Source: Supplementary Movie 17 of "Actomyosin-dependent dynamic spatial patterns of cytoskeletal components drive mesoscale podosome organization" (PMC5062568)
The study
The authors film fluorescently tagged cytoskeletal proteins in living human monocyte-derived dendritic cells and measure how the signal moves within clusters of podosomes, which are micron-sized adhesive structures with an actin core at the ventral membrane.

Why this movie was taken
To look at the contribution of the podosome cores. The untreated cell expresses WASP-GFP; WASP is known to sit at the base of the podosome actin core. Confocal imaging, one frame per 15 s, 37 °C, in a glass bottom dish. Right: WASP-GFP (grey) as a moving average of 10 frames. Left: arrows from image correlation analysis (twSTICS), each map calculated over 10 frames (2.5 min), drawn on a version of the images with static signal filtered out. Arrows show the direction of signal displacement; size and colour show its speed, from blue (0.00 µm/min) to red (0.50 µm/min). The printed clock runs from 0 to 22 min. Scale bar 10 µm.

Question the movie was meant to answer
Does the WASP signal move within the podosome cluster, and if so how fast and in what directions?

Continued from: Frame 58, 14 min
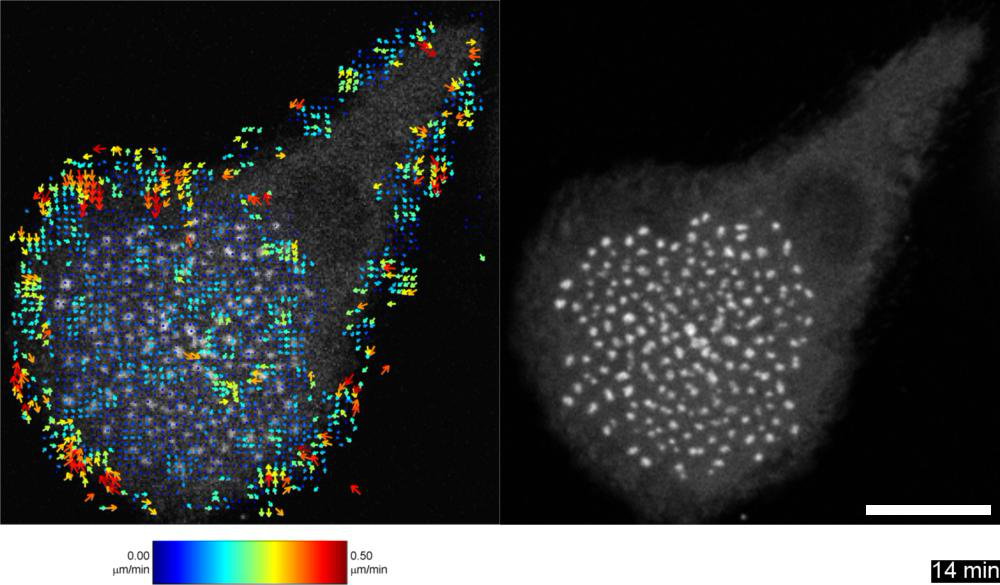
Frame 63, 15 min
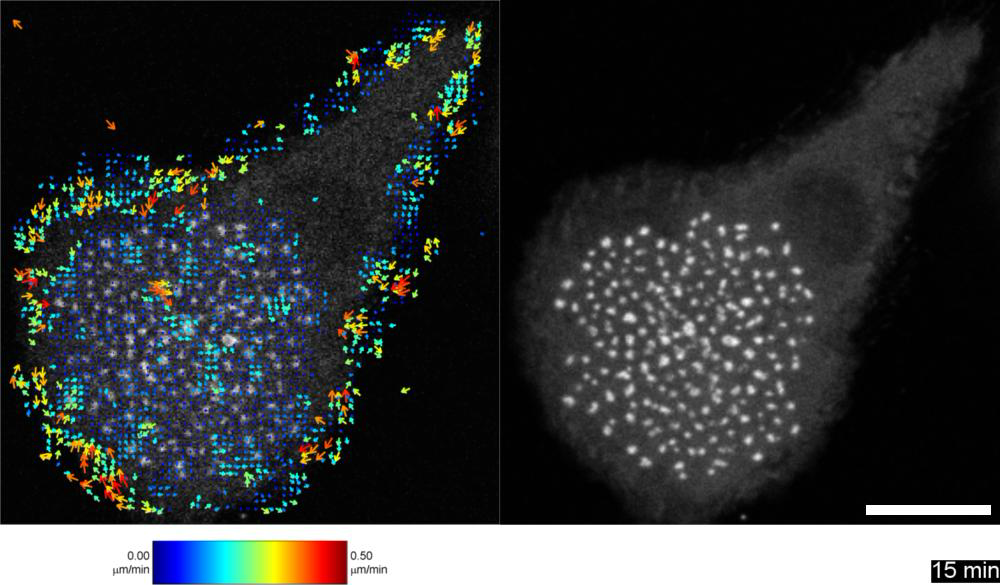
Strong WASP loading passes to a different podosome while the cluster stays anchored. About 3 µm from the centre, toward the extension-facing side, a modest core grows to about 0.8 µm² and brightens over the minute, with low velocity beneath it, so recruitment in place is likely. The larger central core peaks, then its middle dims and it becomes a broad, granular patch, while its neighbour nearly disappears. Whether neighbours compete for WASP is a guess. The other loaded core, toward the side opposite the extension, stays bright, again showing no shared cycle.

The persistent patch beyond the central cores slows to about 0.15 µm/min. At the extension-facing rim, WASP motion peaks near 0.4–0.5 µm/min, then subsides, as an elongated core fades at one end and fills at the other, moving its weight about 0.4 µm along the rim. A new spot reaches about 0.4 µm/min between the centre and the margin beside the extension's base, where WASP shifts from one small core to another about 0.6 µm away. Both events are within or between adjoining cores.

Inward motion at the margin beside the base weakens with little retraction, consistent with episodic cortical flow or ruffling.

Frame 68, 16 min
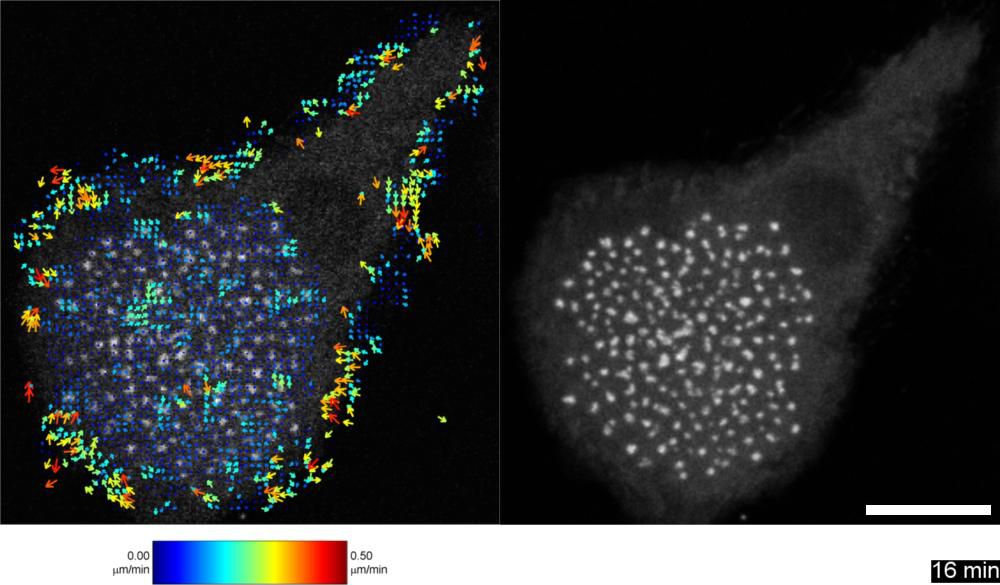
The podosome that was loading WASP hollows out and gives it up within about a minute, while the cluster stays anchored. That core, on the extension-facing side of the centre, darkens in its middle so that WASP briefly forms a ring about 1 µm across, then shrinks to a small spot. The central core fades too and becomes part of a row of short, irregular spots. Loss from the middle outward would fit disassembly of the WASP-rich centre, where other work places branched actin (PMC6858452). The whole cell dims slightly at the end, which explains only a small part of this loss. The loaded core toward the side opposite the extension stays comparatively bright, so single podosomes keep very different schedules.

The fast WASP spot between the centre and the margin beside the extension's base slows steadily from about 0.4 to 0.2–0.25 µm/min and spreads over a few micrometres, as transfer between the two adjoining cores there finishes. On the extension-facing flank, motion builds to roughly 0.2–0.25 µm/min, then eases.

Along the margin beside the base, vectors run more parallel to the edge, perhaps reflecting lateral ruffling, and the outline hardly moves.

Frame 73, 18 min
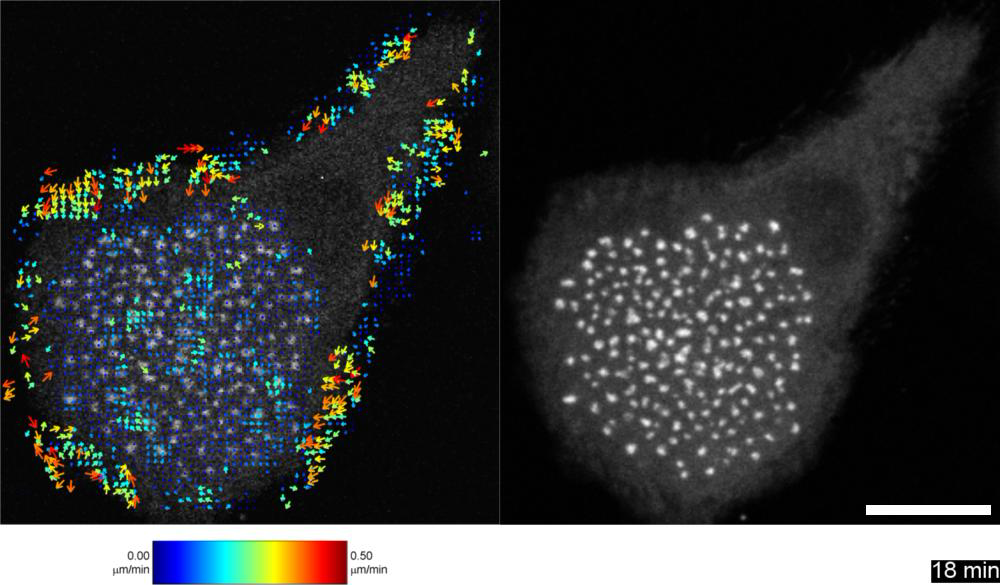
The cluster stays anchored while WASP in its central podosomes goes from a row of short, irregular spots toward more compact, separate cores. Motion beneath them is mostly below 0.2 µm/min, so reassembly or consolidation almost in place fits better than cores sliding apart. On the extension-facing side, a core that was barely visible loads strongly within the minute, the largest gain in the cluster. The whole cell also regains brightness after its brief dimming, so smaller gains elsewhere mean little.

The long-lived WASP patch between the centre and the margin beside the extension's base keeps slowing, to about 0.15–0.2 µm/min, and shrinks to roughly 2 µm. Fast, mixed vectors near the middle die away within about 30 s. They sit where one small spot gives way to another beside it, so they probably mark the end of a local exchange rather than travel. New patches of about 0.2 µm/min build deeper in the cluster and toward the side opposite the extension, where uneven turnover or local tugging remains likely.

Along the margin beside the base, motion that ran parallel to the edge gives way to a strong inward patch further from the extension, at about 0.25–0.4 µm/min. The outline hardly retracts, again favouring episodic cortical flow or ruffling.

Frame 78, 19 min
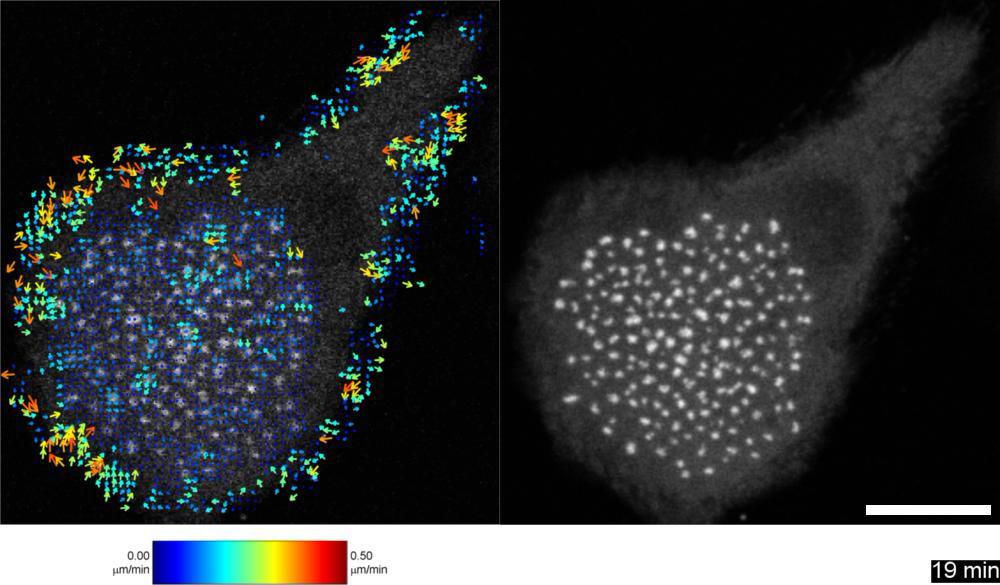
The cluster stays anchored while WASP loading moves to another central podosome. About 3 µm from the centre on the extension-facing side, near where a core loaded at about 15 min, a modest core becomes rounder and brighter, and the irregular group beside it resolves further into separate spots. Velocity there is low, mostly 0.1–0.2 µm/min, so recruitment in place or uneven turnover fits better than a core travelling in.

The patches deeper in the cluster and toward the side opposite the extension reach about 0.2–0.25 µm/min within the first 15–30 s, then largely fade. Slow motion of about 0.15–0.2 µm/min meanwhile spreads between the centre and the rim nearest the extension's base, in differing directions. Cores there keep their places, so unsynchronized turnover or local tugging remains likely; the few faster vectors are too isolated to read as travel.

Along the margin beside the base, the strong inward patch lasts about 45 s, then breaks into slower, mixed motion without visible retraction, as an ending episode of cortical flow or ruffling would.

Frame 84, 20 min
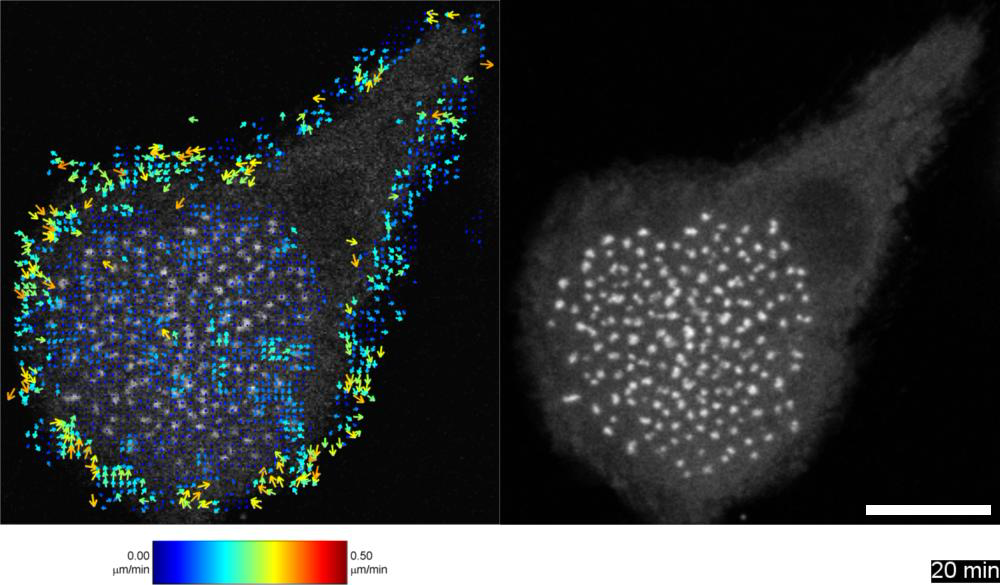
Several podosomes lose WASP while the cluster stays anchored. The central core on the extension-facing side gives up part of what it had just loaded and dims toward the level of its neighbours, and the nearby central group becomes a tighter, irregular row of spots. A few micrometres deeper, a bright core shrinks to a small, faint spot, one of the largest losses of the interval. The core toward the side opposite the extension, which had stayed bright for minutes, fades as well. Beside the central cores, WASP motion builds over about 45 s to roughly 0.2–0.25 µm/min, then eases. No core makes a matching move, so uneven disassembly, perhaps with local tugging, fits better than sliding.

As this patch slows, slower ones of about 0.15–0.2 µm/min strengthen toward the nearby flank, one a few micrometres outward and another closer to the rim. The sequence could reflect tension passed through actomyosin links, but the patches overlap in time and differ in direction, so independent turnover is equally possible. Earlier patches near the extension-facing rim and deeper in the cluster fade.

At the margin opposite the extension, vectors keep pointing inward but slow, with little retraction, consistent with cortical flow or ruffling there too.

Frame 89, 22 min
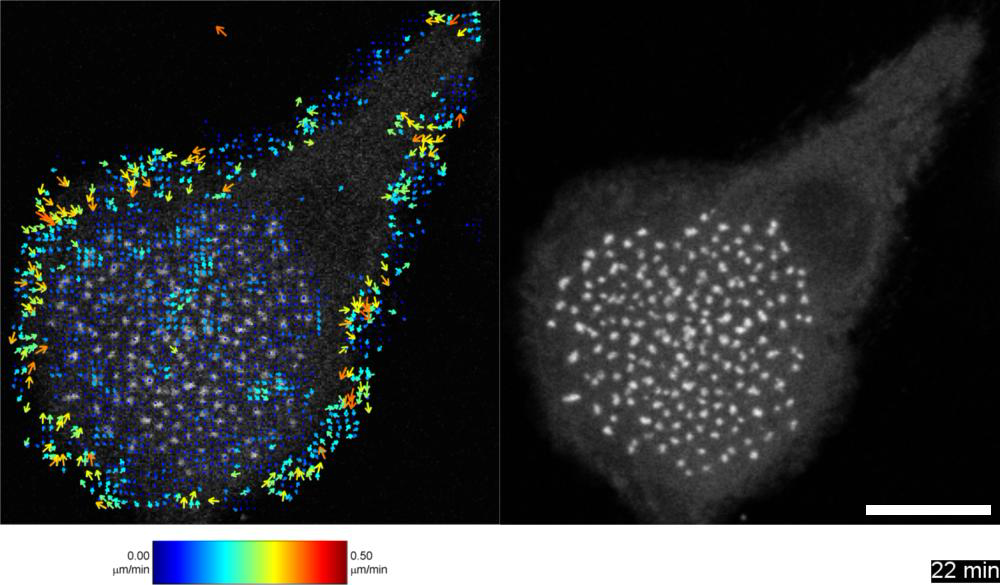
The cluster ends this interval in the place it started, but with a largely rebuilt set of podosomes. Over 22 min its outline and centre hold to within a few tenths of a micrometre, yet the pattern of cores no longer resembles the first one: only about a third can be followed throughout, and those have typically shifted by about 0.6 µm.

In the last minute or so, the patch a few micrometres out toward the extension-side flank fades within about 45 s, while the one closer to the rim persists at low speed. WASP motion builds on the other side of the centre, toward the margin beside the extension's base, reaching 0.2–0.25 µm/min in differing directions before easing. It lies beside a core that fades to a smear while a neighbour brightens. This weakens my suggestion of tension relayed outward; independent turnover fits better. The tight central row loosens into more distinct spots.

Inward motion at the margin opposite the extension breaks into mixed vectors with almost no retraction, as an ending cortical flow or ruffling episode would.

WASP motion in the cluster is thus mostly slow, local and transient, without a common direction, but over minutes it adds up to replacement and short shifts of most cores.

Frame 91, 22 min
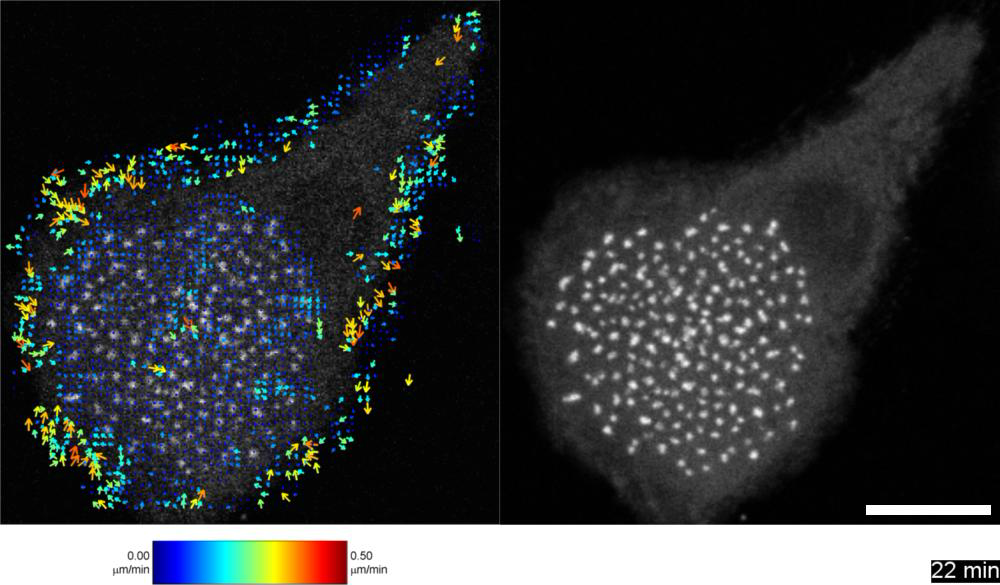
The podosome cluster stays anchored in these last 30 s, and its cores keep essentially the same places and brightness. Because the two averages share most of their data, this shows continuity rather than fresh proof of stability.

WASP motion between the centre and the margin beside the extension's base eases to mostly 0.1–0.15 µm/min, while the patch near the extension-side flank persists at about 0.2. A small patch strengthens at the rim facing the extension to roughly 0.15–0.2 µm/min, with a few faster vectors at its edge. No core there makes a matching move, so local turnover or slight tugging remains likely. The isolated fast vectors near the centre are too brief and sparse to read as travel.

At the cell margin, inward vectors gather beside the cluster on the base side, and others opposite the extension run mostly along the edge. The outline does not shift, consistent with cortical flow or ruffling, though weak edge signal may contribute.

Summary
This dendritic cell grips the glass through one cluster of about 190 podosomes, some 21 µm wide, which stays in place from 0 to 22 min. Its individual cores do not: the pattern changes steadily and no longer resembles the first one by the end. About a third of the cores can be followed throughout, and these typically shift by 0.6 µm. Other work places WASP with branched actin at the core's centre and myosin IIA on filaments linking podosomes (PMC6858452). Here, WASP loads into a few cores that swell, lose their middle and come apart. A tight pair brightens to about 3 min and fragments by 6 min. A central core reaches about 1.25 µm² at 10 min, darkens from within and becomes two cores by 12 min, which then load again. One of these lasts to 15 min while its neighbour fades, and a core 3 µm away loads at 15 min, forms a ring and collapses by 16 min. A core toward the side opposite the extension stays bright from 13 to beyond 16 min, so cores keep separate schedules. Inward marginal motion comes and goes with little retraction, probably cortical flow or ruffling.

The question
Yes, WASP signal moves within the cluster, but slowly and locally. Most of the cluster is below 0.1 µm/min; active patches run at about 0.1–0.3 µm/min, with brief spots up to 0.4–0.5. Tracked cores creep at a median of about 0.07 µm/min. Directions differ between patches, and neighbouring cores share neither direction nor timing, so there is no cluster-wide flow or clear wave of WASP. In the same study's vinculin movie, neighbours within 2 µm do brighten and dim together. Two untreated actin movies differ: one shows weak coordination, the other none. Other work reports actin oscillations of 5–8 min, coordinated over about 3 µm (PMC10202956).

The fast patches examined closely lie on cores that divide (1–2 min), stretch about 0.7 µm toward the cluster's edge (3–6 min), dissolve (8 and 10 min) or pass WASP to a neighbour (15 min). What moves is therefore mostly WASP within or between adjoining cores. Slow patches remain ambiguous, averaged windows overlap, and one untreated cell without perturbation cannot show what drives the motion.

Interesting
The strongest loading happens near the cluster's centre: every one of the brightest cores I could pick out lay within about 4 µm of it. Central cores are also slightly more crowded, and new ones appear there nearly twice as often. Central podosomes may divide and merge more often. I am moderately confident. Super-resolution imaging of WASP with an actin marker, tracking cores by radial position, would test it.

Overloaded cores darken in the middle before they break up, most clearly at 10–12 and 16 min, and the signal there was not saturated. Perhaps the branched-actin centre disassembles first. Averaging over 10 frames could also blur two separating cores into a ring, so unaveraged images with an actin marker are needed.

A dim oval at the extension's base, visible from the start, is probably the nucleus, which displaces cytosolic WASP. Confidence is moderate; a nuclear dye and z-stacks would decide.

